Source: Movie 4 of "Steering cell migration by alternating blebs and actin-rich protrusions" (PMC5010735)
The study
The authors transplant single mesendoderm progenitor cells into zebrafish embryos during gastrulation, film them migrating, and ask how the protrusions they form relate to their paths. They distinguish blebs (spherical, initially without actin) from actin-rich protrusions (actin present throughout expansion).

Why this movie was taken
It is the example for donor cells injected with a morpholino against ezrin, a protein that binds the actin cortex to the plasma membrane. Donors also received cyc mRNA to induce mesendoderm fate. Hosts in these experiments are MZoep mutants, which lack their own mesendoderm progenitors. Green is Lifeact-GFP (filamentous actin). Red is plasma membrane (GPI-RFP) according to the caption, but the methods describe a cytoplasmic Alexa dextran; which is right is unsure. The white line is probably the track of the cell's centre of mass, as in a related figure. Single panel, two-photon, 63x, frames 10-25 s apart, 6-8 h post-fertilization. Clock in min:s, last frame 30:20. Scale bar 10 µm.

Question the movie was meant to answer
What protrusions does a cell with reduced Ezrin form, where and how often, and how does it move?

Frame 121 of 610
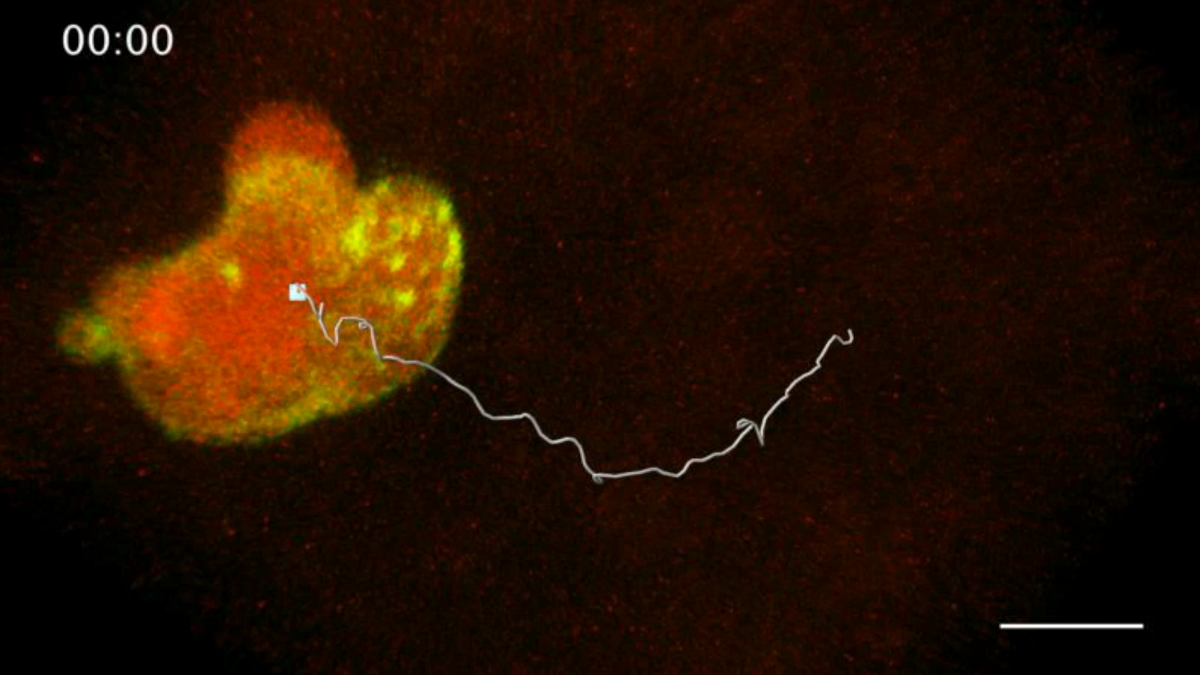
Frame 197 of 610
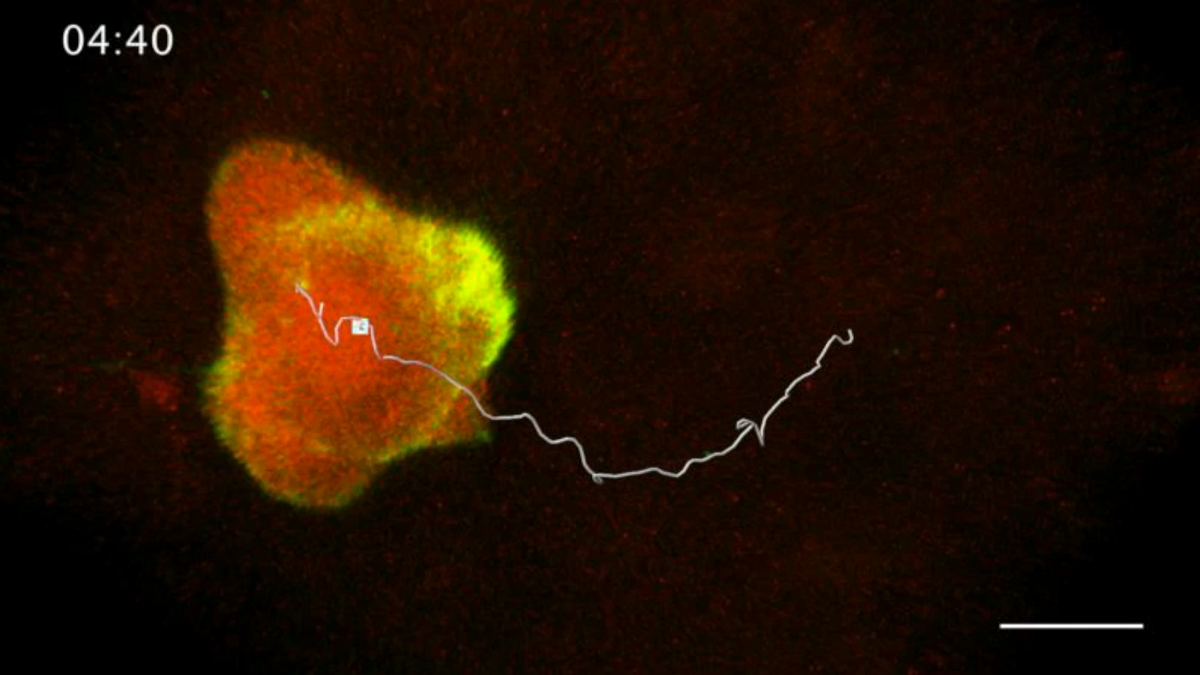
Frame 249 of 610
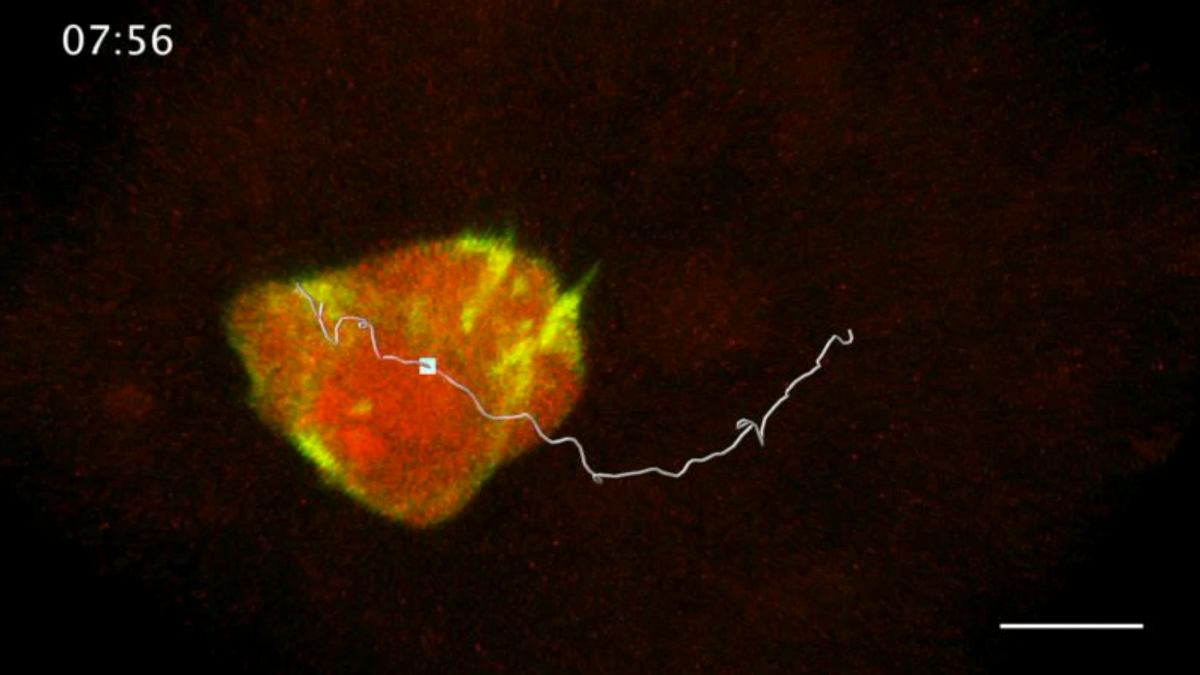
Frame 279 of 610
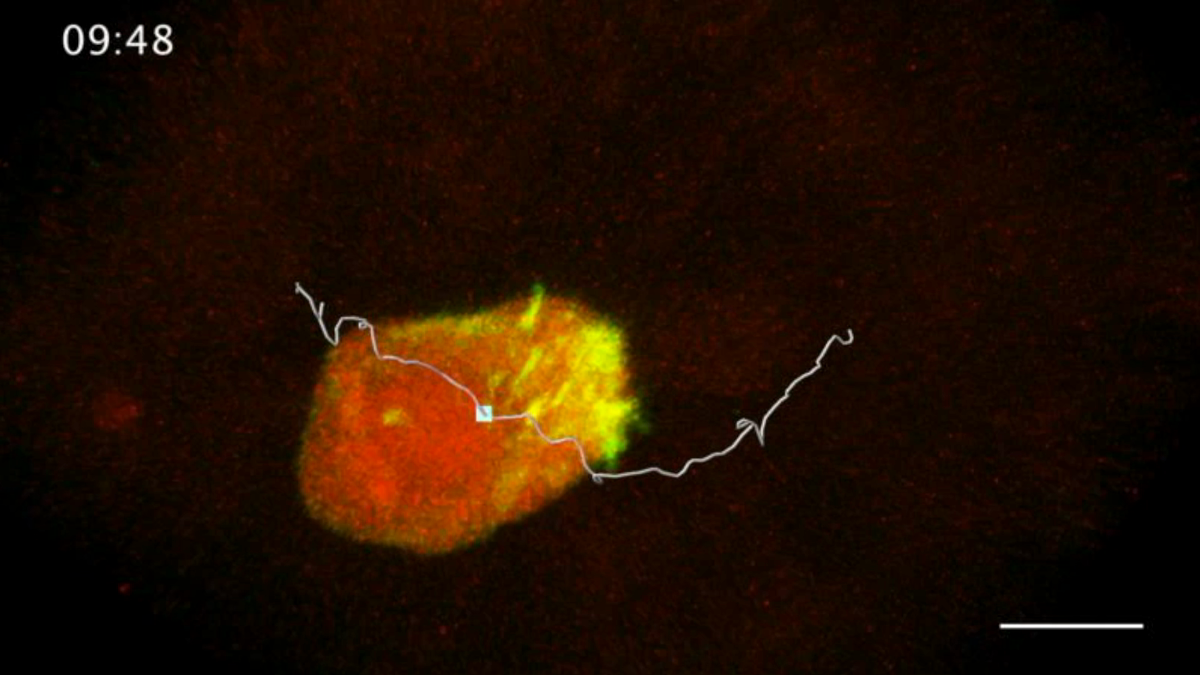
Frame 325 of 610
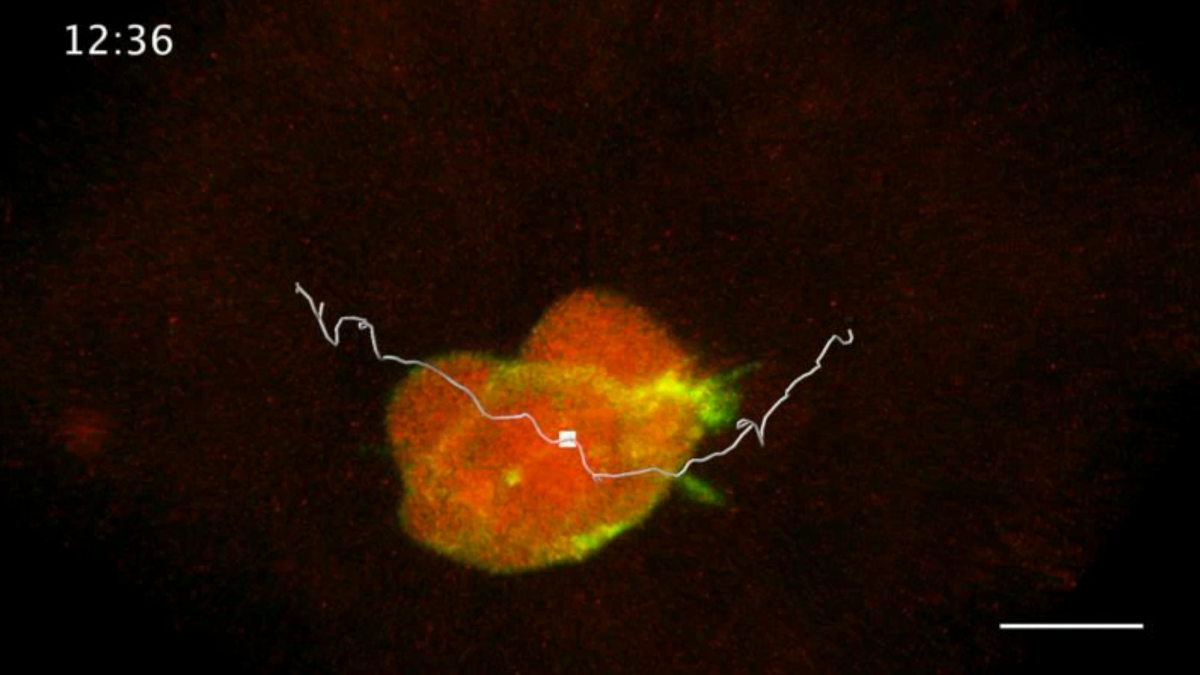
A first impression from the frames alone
The cell sheds a cytoplasm-containing fragment that outlives its actin signal and stays visible for about 15 minutes. Frames: a Lifeact-rich rear knob at 00:00 becomes a thread by 01:38. From about 03:44 a separate body, roughly 3 µm wide, carries the second marker with little Lifeact. A similar body can be followed at nearly the same place until about 19:36 and is not found later. Known: retraction fibres can leave membrane-bound remnants, and migrasomes have been described in zebrafish gastrulation. Inference: easy membrane-cortex separation may favour pinching off a rear bleb or tether, giving a cytoplast or migrasome-like body. Its disappearance could be lysis, uptake by a host cell, or drift out of the imaged depth.

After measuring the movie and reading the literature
A red, actin-poor body remains behind one cell
Behind one transplanted zebrafish cell with reduced Ezrin, a body about 2.5 µm wide with the red label but almost no actin signal appeared as a rear knob thinned and stayed visible for about 19 minutes; a similar body appeared for about a minute in 1 of 3 control cells, and whether either was really cut off from its cell could not be tested.

The tests that would prove shedding (z-stacks, membrane and host markers, counts per genotype) cannot be run on these files. What follows is what is seen, in 1 ezrin-MO cell and 5 comparison cells.

At the start the Ezrin-reduced cell has a rear knob with red label and Lifeact. Within about a minute it narrows to a neck. A red-only area then appears beside its green core while the green part thins to a thread. That area grows from 0.3 to 7.5 µm2 between frames 137 and 159; by frame 167 green outside the cell has fallen from 158k to 12k and about 30% of the red remains, though the red falls unevenly.

The remaining body, about 2.5 µm wide, stands well above background from 02:34 to 20:18 and is last seen near 21:14 beside the dark edge of the field. The first reader was right that it exists and outlives its actin signal. It is not stationary: it first moves with the cell rear, then drifts several micrometres. It most likely left the imaged volume.

In Movie 1, a wild-type cell extends a protrusion with a two-coloured swelling; the green withdraws and the green-to-red ratio falls from 1.73 to 0.10. This red-only state lasts about a minute; then protrusions reach the body, green returns and tracking is lost. It is therefore a weaker case than the target. Still, a similar event in 1 of 3 control cells gives no support to an Ezrin effect; a difference in rate is untested. Sampled frames of Movies 2, 3 and 5 (4 cells) showed none.

A donor remnant of a retracting protrusion fits best, at about 55%. Red debris gripped and released is the main rival (about 30%): unrelated red specks occur in Movies 1 and 2, and the body has less green than nearly all equally dim cell-rim pixels, odd for fresh donor cytoplasm. An early tether also remains possible.

The source passages, Figs 2-4 and Supplementary Methods examined do not mention detached pieces; Figs 1, 5 and S1-S5 were not opened. Methods and legends identify red as cytoplasmic dextran. Micron-sized bodies on retraction fibres are known as migrasomes, including in zebrafish gastrulation, but I saw these papers only as listings. This is probably an instance of a familiar event, of modest interest.

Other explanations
1. Red debris or a host vesicle already present, gripped by the protrusion and then released (about 30%). For: red specks far from the cell occur in Movies 1 and 2. The body's green excess is about 3-7, below the 2nd percentile (8-18) of cell-rim pixels with red excess 30-50. Faint right-edge red patches have ratios of about 0.07-0.23, but that measurement followed the brightest spot and may not be one object. The knob could have hidden such a body before frame 145. Against: Movie 1's swelling arises within a protrusion that grew out of the cell.

2. Still-tethered swelling, never severed or severed late (about 15% for the early minutes). For: it is dragged with the cell until about 04:30. Against: later it moves left while the cell moves right.

3. Noise, repeated frames or compression: excluded by signal far above background in the distinct images printed from 02:34 to 20:18.

4. Rapid uptake by a host cell that quenches GFP but not the red dye: untestable here; hosts are not visibly labelled. It would be a fate of a donor fragment and so overlaps the best explanation.

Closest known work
The only paper I opened is the source paper, PMC5010735. No literature paper was opened: reads of PMC2994655 and PMC11473597 were refused when the budget ended. The following were seen only as search listings.
PMC9023195 (migrasome review): micron vesicles form at tips or junctions of retraction fibres, are released, then are taken up or rupture; gives cues in zebrafish gastrulation. Same: retracting protrusion, cell contents, left behind. Differs: no marker here.
PMC11473597 (migrasome review): same points.
PMC7400516: its reference list cites Jiang 2019 on migrasomes in zebrafish gastrulation; the original was not read.
PMC2994655: membrane-to-cortex attachment in zebrafish mesendoderm progenitors; whether it notes shed fragments is unchecked.
PMC9536838: C. elegans germ cells form lobes eaten by neighbours; different organism.
Left as possibly new: only that green leaves before red, in 2 of 6 cells viewed; not checked against any opened paper.

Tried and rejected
Noise and repeated frames (rejected). Ezrin-specific shedding (no support; rate difference untested). Background-motion registration failed on a software argument and was not repeated, so host drift was judged only from averaged images. A first threshold tracker lost the body in many frames and was replaced. The Movie 1 tracker had signal-to-noise of only about 3-7 up to frame 285 and below 2 from 290, so later persistence of that body is not established. The last searches and reads were refused when the budget ended; no further test could be run for this revision.

